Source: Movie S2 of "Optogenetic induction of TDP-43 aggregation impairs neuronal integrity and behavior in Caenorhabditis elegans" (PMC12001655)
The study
The authors express human TDP-43, fused to mCherry and the light-responsive clustering domain Cry2olig (opto-hTDP-43), in all neurons of C. elegans (rgef-1 promoter). Blue light is used to drive clustering of the fusion protein, and they test what this does to neurons and behaviour.

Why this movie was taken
It is an example of the thrashing (swimming) assay in liquid. The worms are opto-hTDP-43 animals exposed to continuous blue light (475 nm) for 120 h from the late L4 stage, to day 5 of adulthood; Movie S1 is the dark-kept counterpart. In the assay, worms are washed and put in a 40 µl drop of M9 buffer on an unseeded agar plate, given 30 s to adapt, and changes of head direction are counted for 30 s. Single panel, apparently plain transmitted light; no fluorescence is shown, and the bright disc is presumably the drop. The smaller worm-like shapes are not explained. No clock or scale bar; frame interval and playback speed are not stated.

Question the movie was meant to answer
How do opto-hTDP-43 worms move in liquid after prolonged blue light, and how often do they bend?

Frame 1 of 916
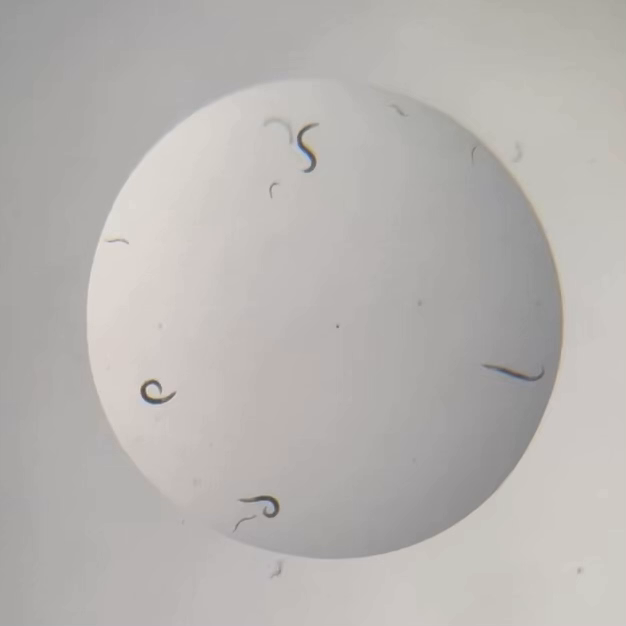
Four adult worms sit in the drop, and their body posture is the readout of a motor circuit whose neurons all carry opto-hTDP-43. In healthy C. elegans, swimming is a rapid alternation of dorsal and ventral C-shaped bends, close to two cycles per second in young adults. Cholinergic motor neurons contract body-wall muscle on one side while GABAergic neurons relax the other, and stretch feedback carries the bend from head to tail. The rgef-1 promoter restricts the fusion protein to neurons, so a primary defect should lie in neuronal drive rather than muscle. Blue light makes Cry2olig cluster, and the assay asks whether five days of this has impaired the rhythm; the clusters themselves cannot be seen here.

The adults are caught in dissimilar shapes: one holds two opposite bends in an S, one is curled almost into a closed ring, one is tightly hooked at one end, and one is nearly straight except for a curled tip. The ring and hook could reflect poorly balanced dorsal and ventral drive, but a swimming worm may pass briefly through deep bends, so only persistence would separate these. The small, thin worms are probably larvae, perhaps the adults' offspring, and should be kept out of the bend count.

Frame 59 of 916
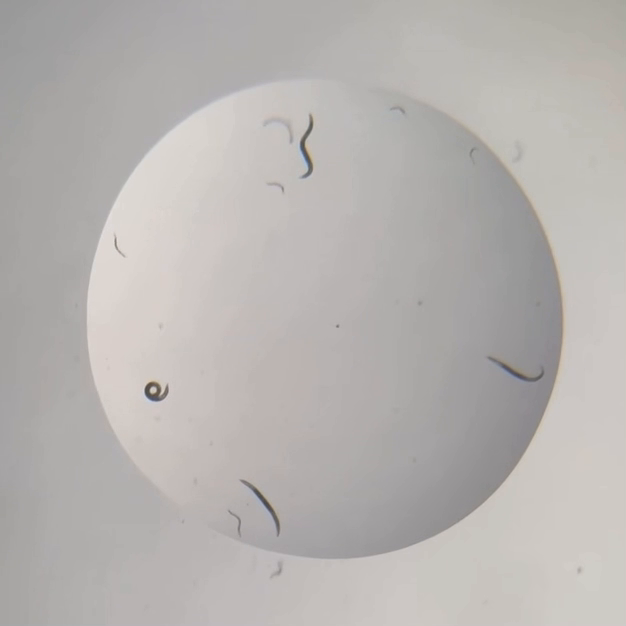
The adults' motor circuits still produce bends, but slowly and unequally. The worm nearest the right edge of the drop alternates properly: it straightens, arches to the opposite side by frame 37, then returns to almost its starting posture, roughly one full cycle. If the 916 frames span the 30 s count, that took about 2 s, well below healthy swimming. The lower worm unwinds its hook, and near frame 50 its lower end briefly curves the opposite way before bending back, so it can cross sides, if only slightly. The upper worm only relaxes its S without clearly reversing it.

The ringed worm instead closes into a coil by about frame 9 and holds it, suggesting sustained contraction on one side without the opposing phase. Coiling often accompanies abnormal cholinergic signalling, and worms expressing ordinary human TDP-43 in all neurons already thrash less and coil (PMC10163325). The protein itself, and not only its light-driven clustering, could therefore produce this. The small worms flex repeatedly meanwhile, so the liquid itself permits vigorous bending.

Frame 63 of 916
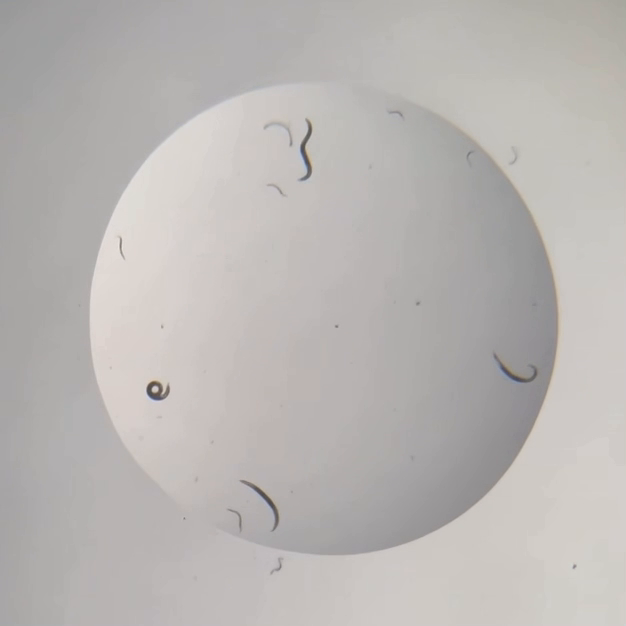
The worm nearest the right edge of the drop is building a bend: curvature that was mostly confined to its curled end now reaches the midbody, so it goes from nearly straight with a hooked tip to a deep J. More body-wall muscle along the same side is presumably being recruited, by motor neuron drive and perhaps stretch feedback. Which end is the head is unclear, so I cannot say whether this wave runs in the normal head-to-tail direction. The lower worm also deepens its arch at one end, showing it can bend again after unwinding its hook.

The coiled worm stays closed and the upper worm keeps its S; their slight displacement comes with a small refocus. If the movie spans 30 s, this interval is only about 0.13 s, roughly a quarter of a healthy swimming cycle. The unchanged coil therefore adds little evidence for persistent one-sided contraction, and neither deepening bend is yet a countable reversal.

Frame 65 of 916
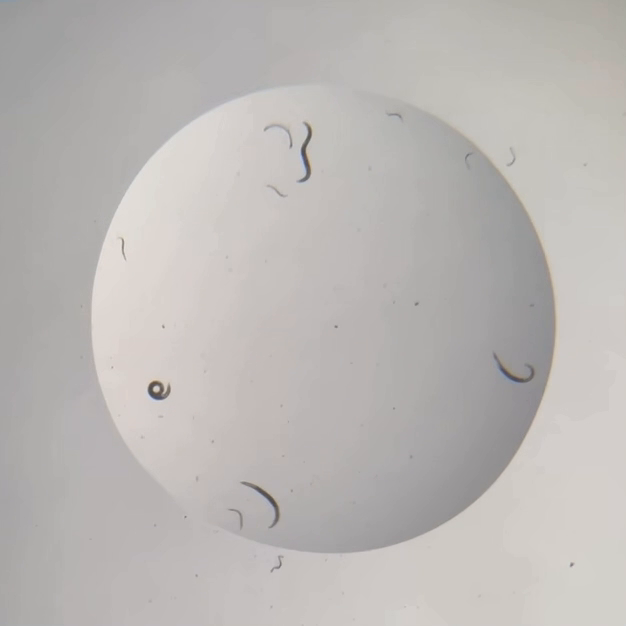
The two bending adults are still in the same contraction phase, with no switch to the opposing muscles. The lower worm deepens its arch a little, as its ends draw closer together by more than the slight change of scale from refocusing can explain. The worm nearest the right edge keeps its J, and its hooked end and midbody round slightly further, consistent with continued drive to muscle on the same side. Neither change adds a countable reversal.

The coiled worm stays closed and the upper worm essentially keeps its S. If the movie spans 30 s, only about 0.07 s has passed, a small fraction of even a healthy swimming cycle, so this stillness cannot separate a stalled motor circuit from a slow one. It therefore adds nothing on whether clustered TDP-43 is responsible for the slow bending.

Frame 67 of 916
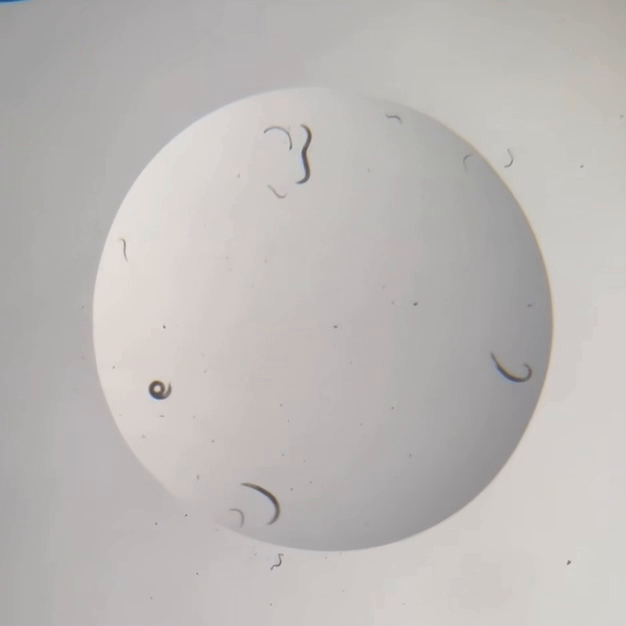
The lower and upper adults are still recruiting muscle, but none of the four switches to the opposite phase. The lower worm closes its arch further, its ends drawing together by roughly a tenth, far more than the slight change of scale, so drive to the same side appears to be still building. In the upper worm the bend at its upper end deepens, giving a 3-like outline of alternating curves. Its motor circuit is therefore active, and the "unchanged S" of recent notes was a slow change rather than a stall. Several bends along one body resemble a crawling waveform more than the single C of healthy swimming, but one posture cannot establish a failure to switch gait.

The worm nearest the right edge holds its J, perhaps near peak contraction, and the coiled worm stays closed. Small worms nearby flex visibly over the same brief interval. No countable reversal is added.

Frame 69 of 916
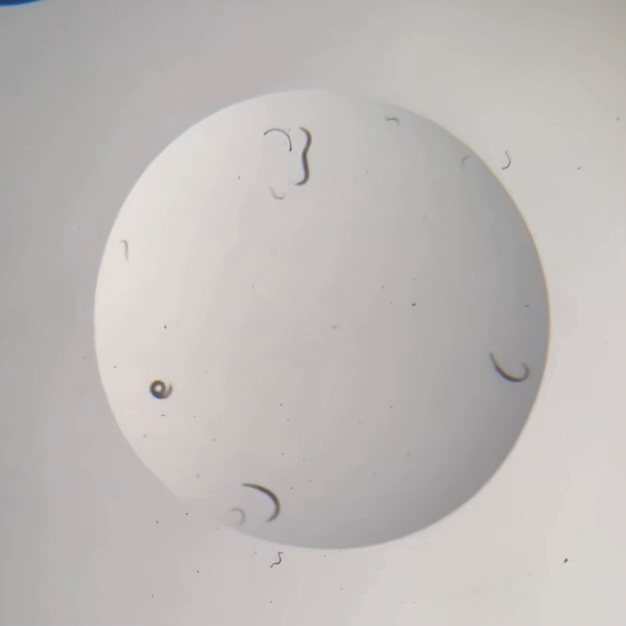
The adults remain in the same contraction phase, and only the lower worm clearly progresses. Its ends draw together by a little under a tenth again, against about a 1% change of scale, so muscle on the inner side of its arch is still shortening. This slow, one-directional build-up across several notes suggests that its motor circuit can sustain a bend but is late in handing over to the opposing side. A slow but intact rhythm would look the same until a reversal appears or fails to appear.

The worm nearest the right edge holds its J without unbending, the upper worm keeps its alternating curves with no clear further deepening, and the coiled worm stays closed. The small worm just below the upper adult rounds from a shallow hook into a more even U, so bending continues elsewhere in the drop. No adult adds a countable reversal, and at roughly 0.07 s, if the movie spans 30 s, none can be called stalled.

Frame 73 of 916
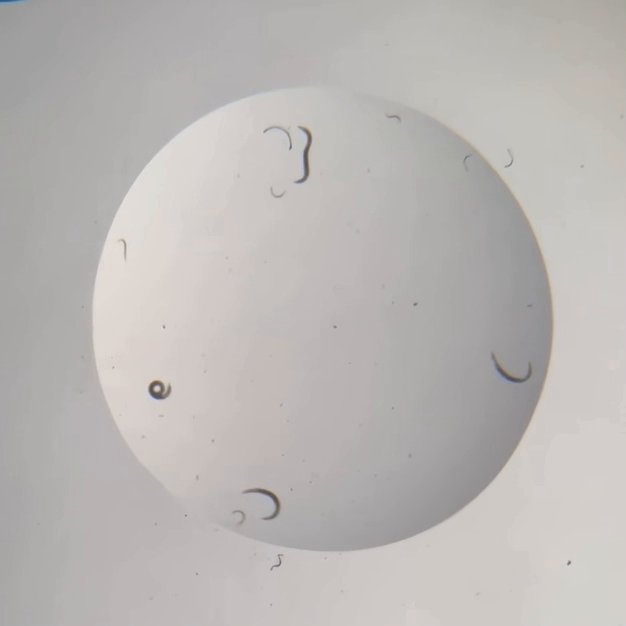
The worm nearest the right edge shows the first sign of leaving its bend: its hooked end opens, so the tip that curled inward now points nearly straight, while the midbody stays curved. The muscle there is probably relaxing, perhaps with opposing muscle taking over, and a switch starting at one end would suit a bend travelling along the body. Elastic recoil would look similar, and since the body has not crossed to the other side, it is not yet a countable reversal.

The lower worm does the opposite, curling its upper end inward and bringing its ends about a quarter closer, far beyond the 1% scale change. Its arch has deepened since the notes before frame 63, so if the movie spans 30 s, this one phase has lasted over 0.4 s, longer than a healthy half-cycle of about 0.25 s. That supports a slow rhythm, whatever its cause. The coiled worm stays closed, and the upper worm holds its curves.

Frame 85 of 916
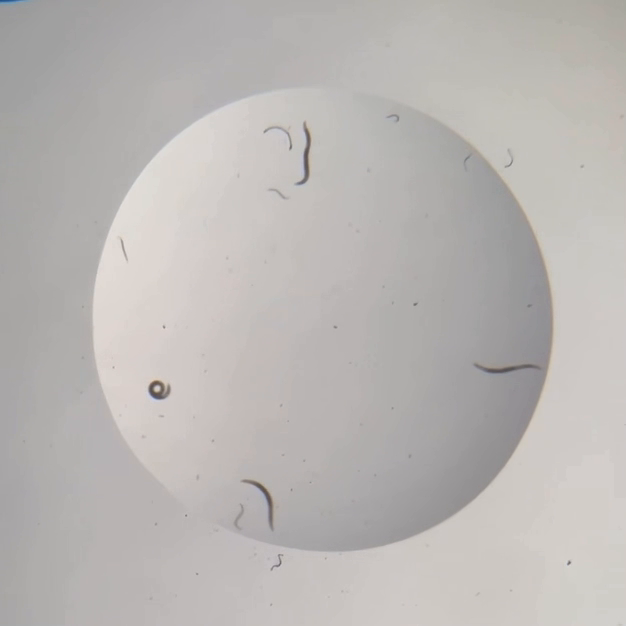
Two adults now hand over from one bend to the next, so their motor circuits are slow rather than stalled. The worm nearest the right edge unbends from its hooked end first, and that end now curves slightly the opposite way while its other end keeps the old curvature. Elastic recoil should not carry it past straight, so opposing muscle is probably active, with the switch spreading along the body; a full reversal is still pending.

The lower worm briefly holds its arch, then swings its lower end outward until that half is nearly straight. This release takes about 0.3 s if the movie spans 30 s, against a longer build-up, so its delay may lie in switching sides more than in relaxing muscle. The upper worm also straightens its upper end, keeping its lower hook.

The coil has stayed closed since about frame 9, now about 2.5 s and several healthy cycles, which strengthens the case for sustained one-sided contraction. The small worm below the upper adult reverses its U meanwhile.

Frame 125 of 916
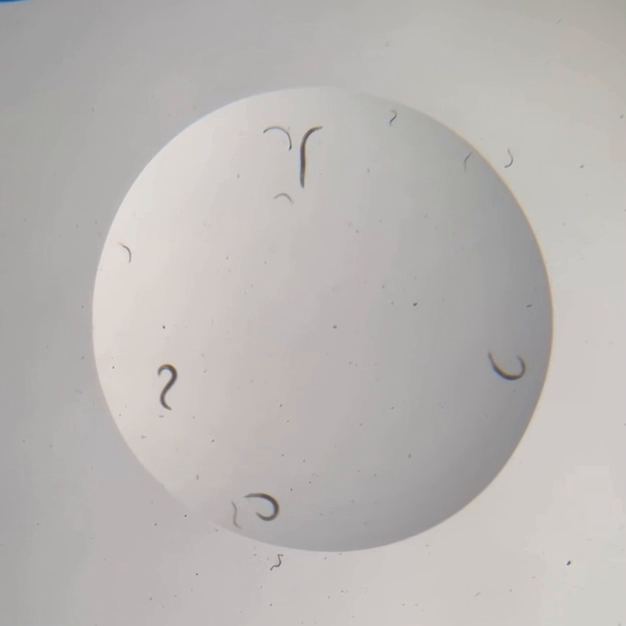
All four adults now relax or reverse a bend, so their motor circuits can still hand over between opposing muscles. The worm nearest the right edge completes its pending reversal, arching fully to the other side and then swinging back into a deep U. From its J around frame 67, that is one cycle in about 1.9 s if the movie spans 30 s, repeating the slow rhythm seen earlier.

The lower worm crosses only briefly and shallowly, near frame 97, before curling deeply to its original side again. Its drive looks biased to one side, though the handover itself is quick, which weakens my suggestion that switching is its slow step. The upper worm makes a shallow opposite bend, partly straightens, then curves its upper end.

The coil, closed for over 3 s since about frame 9, opens when the end wound inside slides out from about frame 101 and curves the opposite way, leaving a question-mark shape by frame 117. Its one-sided contraction is therefore prolonged but reversible, and opposing muscle probably contributes near that end. One group of worms cannot show that TDP-43 clustering causes these defects.

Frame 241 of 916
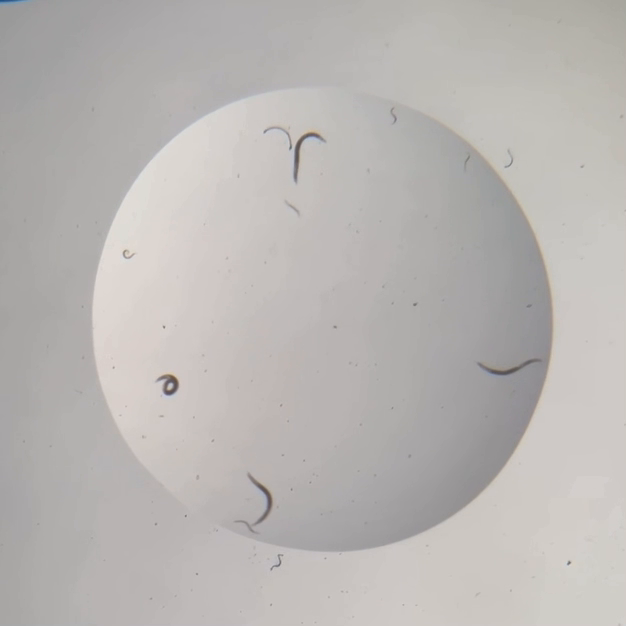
The motor circuits now diverge: three adults keep alternating while another locks back into a coil. In the worm that had opened to a question mark, the freed end swings to the same side as the remaining bend, giving a C and then a tight loop held from about frame 183, roughly 1.9 s if the movie spans 30 s. Opposing drive therefore did not persist, and relapse to the same side suggests a dorsal-ventral imbalance, at least for now. Abnormal motor-neuron output is plausible, but unproven.

The worm nearest the right edge makes two U-to-arch-and-back cycles at about 1.7 s each. Each bend starts at its outer end and reaches the inner end about a quarter of a second later, so the wave still travels along the body; that leading end is probably the head. The lower worm crosses to its opposite side twice, near frames 159 and 205, so it too runs at about 1.6 s per cycle, although these bends are shallower than those on its favoured side. The upper worm reverses its upper bend and returns once, then straightens and bends the same way again, the least regular of the three.

The thin worm beside it keeps the same arc, so not every small worm is actively bending.

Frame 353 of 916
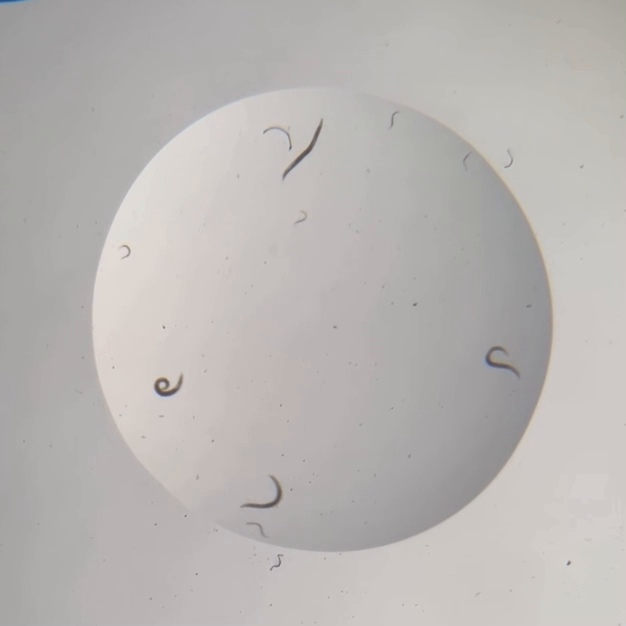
The motor circuits that looked locked or biased to one side now drive opposing bends, so slow, irregular alternation fits better than a fixed dorsal-ventral imbalance. The coiled worm loosens by frame 260, passes through an S and by frame 297 hooks to the other side; it then straightens except for one curled end and coils again to its original side by frame 353. Opposing drive can therefore take hold in this animal, although closed coils still recur. The lower worm holds a deep opposite C around frame 283, its first opposite bend as deep as those on its favoured side, before curling into a spiral on its usual side.

The worm nearest the right edge shifts from open arches to near-rings separated by S shapes, so contraction is strong but poorly timed, perhaps through weak coordination between body regions. The upper worm swings its upper end across once, then stays nearly straight from about frame 334, the weakest output of the four. If the movie spans 30 s, this took about 3.7 s, enough for seven healthy cycles.

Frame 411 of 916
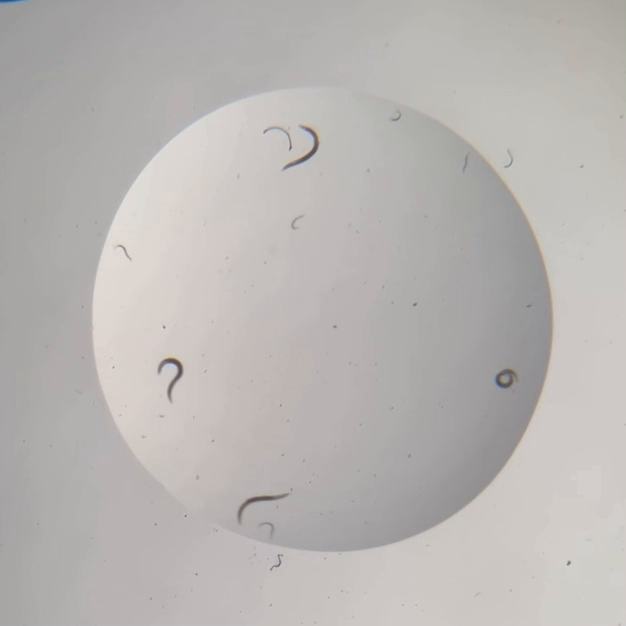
The motor circuits keep alternating in episodes, and the fast and the coiled states turn out not to belong to particular worms. The lower worm now swings from its upward bend to the opposite one, back, and over again by frame 393, a little under a second per cycle if the movie spans 30 s, with nearly equal bends to the two sides. That is about twice the pace of the worm nearest the right edge earlier; its rhythm generator and muscles can still run closer to healthy speed.

The right-edge worm reverses its C between frames 372 and 392, then keeps curling to the new side into a closed ring, perhaps because the opposing phase fails to end the bend in time. The earlier coiler holds its coil for about 1.3 s, then unwinds within roughly 0.6 s into a question mark as its inner end slides out, much as at frame 125. The upper worm regains drive, but bends twice to the same side with only straightening between, so a tally of reversals would miss these contractions.

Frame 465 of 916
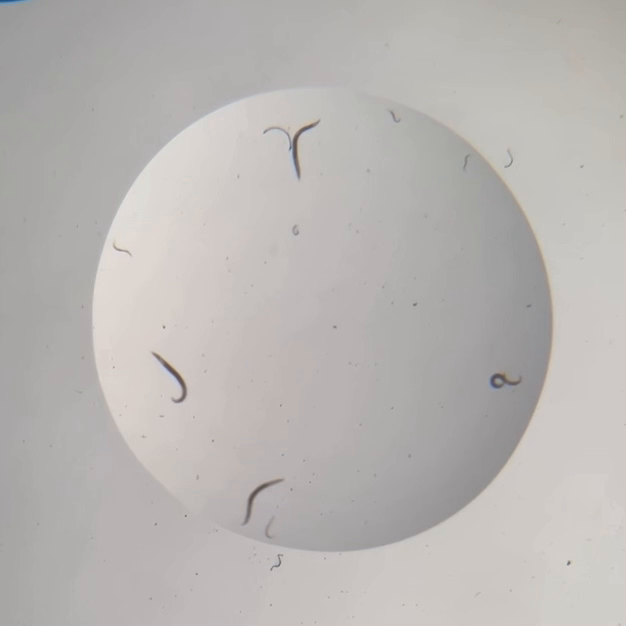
The adults' motor circuits still switch sides, but mostly over part of the body. The earlier coiler opens its upper hook while its lower end curls the opposite way, deepening until frame 447. It then straightens and hooks back to its original side by frame 465, about one alternation in 1.8 s if the movie spans 30 s. The upper worm deepens its C, straightens, then bends its upper end to the opposite side by frame 456, a true reversal unlike its last two bends, although its lower half stays nearly straight. Drive perhaps spreads poorly along its body.

The lower worm arches, opens and arches again twice at about 0.8 s per cycle, with a shallow opposite phase each time: the fastest adult rhythm so far, and a regular one. The right-edge worm stays ringed for at least 1.2 s before one end slides out and curves the other way, while the rest stays looped. This resembles the other coiler's release at frame 125, so local escape from a coil is not peculiar to one animal.

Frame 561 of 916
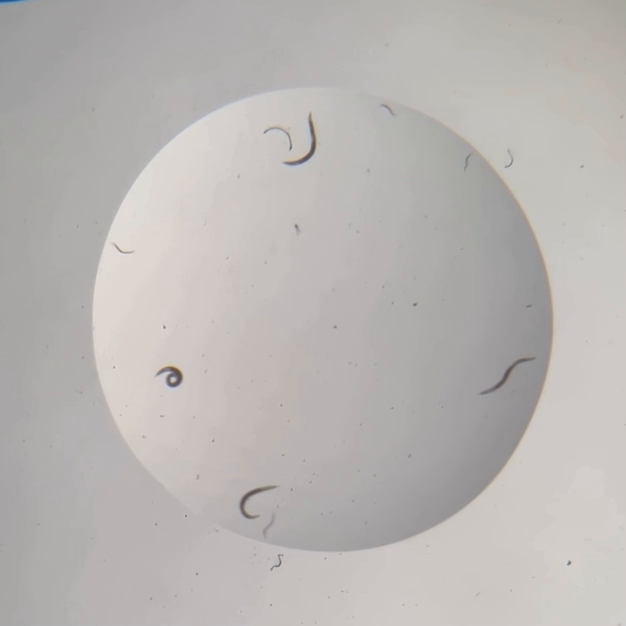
The motor circuits again split into prolonged coiling and slow alternation. The earlier coiler's hooked end keeps curling to the same side, becoming a tight spiral by frame 497 that it holds to frame 561, about 2 s if the movie spans 30 s. The other end stays outside the spiral, so one body region probably gets sustained one-sided drive.

The right-edge worm escapes its ring gradually: the freed end's opposite bend takes over until the body is an open U at frame 545, then a shallow S. Release that began locally thus spreads, probably as opposing motor neurons recruit neighbouring muscle.

The upper worm alternates at its upper end, then forms a full C whose bend shifts into the lower half by frame 561. Its lower half can therefore be recruited, correcting my view of poor spread there. The lower worm completes one more fast alternation, crossing near frame 475 and arching again by 491. It then slows: it bends to the opposite side twice, near frames 511 and 531, with only partial straightening between, before its next deep arch. Its rhythm thus breaks down within about a second, by failing to leave one side.

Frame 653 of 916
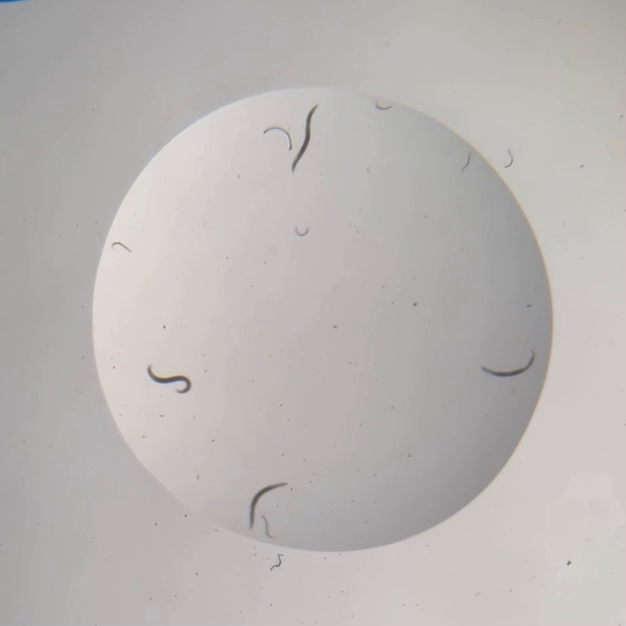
The coiler's motor circuit finally releases its longest one-sided contraction so far, while the other three adults keep alternating. The spiral formed by frame 497 stays shut through about frame 635, some 4.5 s if the movie spans 30 s. By frame 641 the free end has straightened, and by frame 653 most of the body has unwound into an S, with that end bent the opposite way and the other still curled to the original side. Opposing drive this time appears first at the end lying outside the coil. Unwinding is much quicker than the hold, so the coil is not rigid paralysis; the circuit probably fails to end one phase.

The upper worm swings from its leftward C to a rightward C at about frame 611 and back by frame 643, nearly 3 s for that cycle. The lower worm regains its rhythm, crossing to the opposite side near frames 585 and 617 with arches before, between and after, about 1.2 to 1.4 s per cycle. The right-edge worm reverses from U to arch within about 0.7 s, frames 577 to 599, showing quick handover remains possible. It then straightens and re-arches on the same side before returning to a U by frame 657, so its next phase change misfires once.

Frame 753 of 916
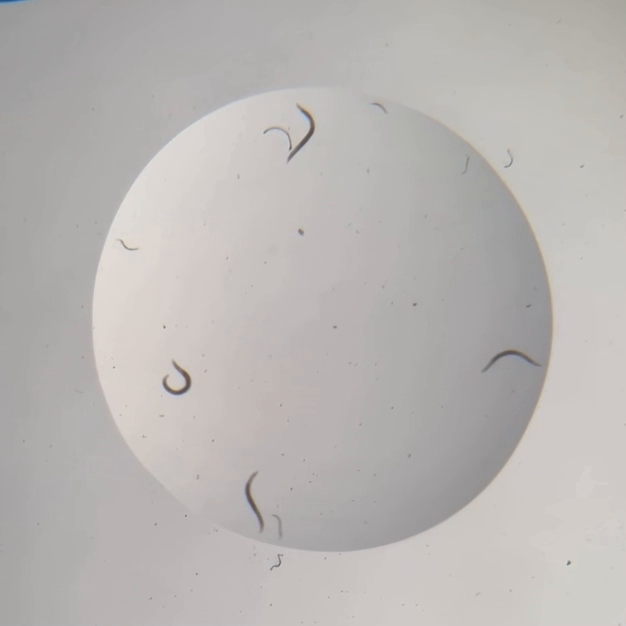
The coiler's circuit carries its handover through the whole body, then over-contracts again. The opposite bend that began at its freed end by frame 653 deepens into a hook at frame 670 and a closed ring by about frame 679. This ring curls to the opposite side from its earlier coils, further evidence against a fixed imbalance. It lasts about 1 s if the movie spans 30 s, opens nearly straight by frame 720, and the worm then recurls almost to a ring on its original side by frame 745.

The right-edge worm swings arch, U, arch between frames 725 and 751, a cycle of about 0.9 s and faster than its earlier swimming. Its slow pace is therefore not a fixed limit. The lower worm reverses fully, then lingers over 1 s in a deep, briefly spiral bend before opening.

The upper worm settles into an uneven but regular rhythm of about 1.2 s per cycle: deep bends to one side at frames 677, 715 and 751, with shallow opposite bends at 695 and 727. Its opposing drive is thus weak rather than absent. A small worm in mid-drop shortens to a compact dot while staying straight, so it has probably turned end-on to the viewer; bends out of the focal plane can be hidden in this view.

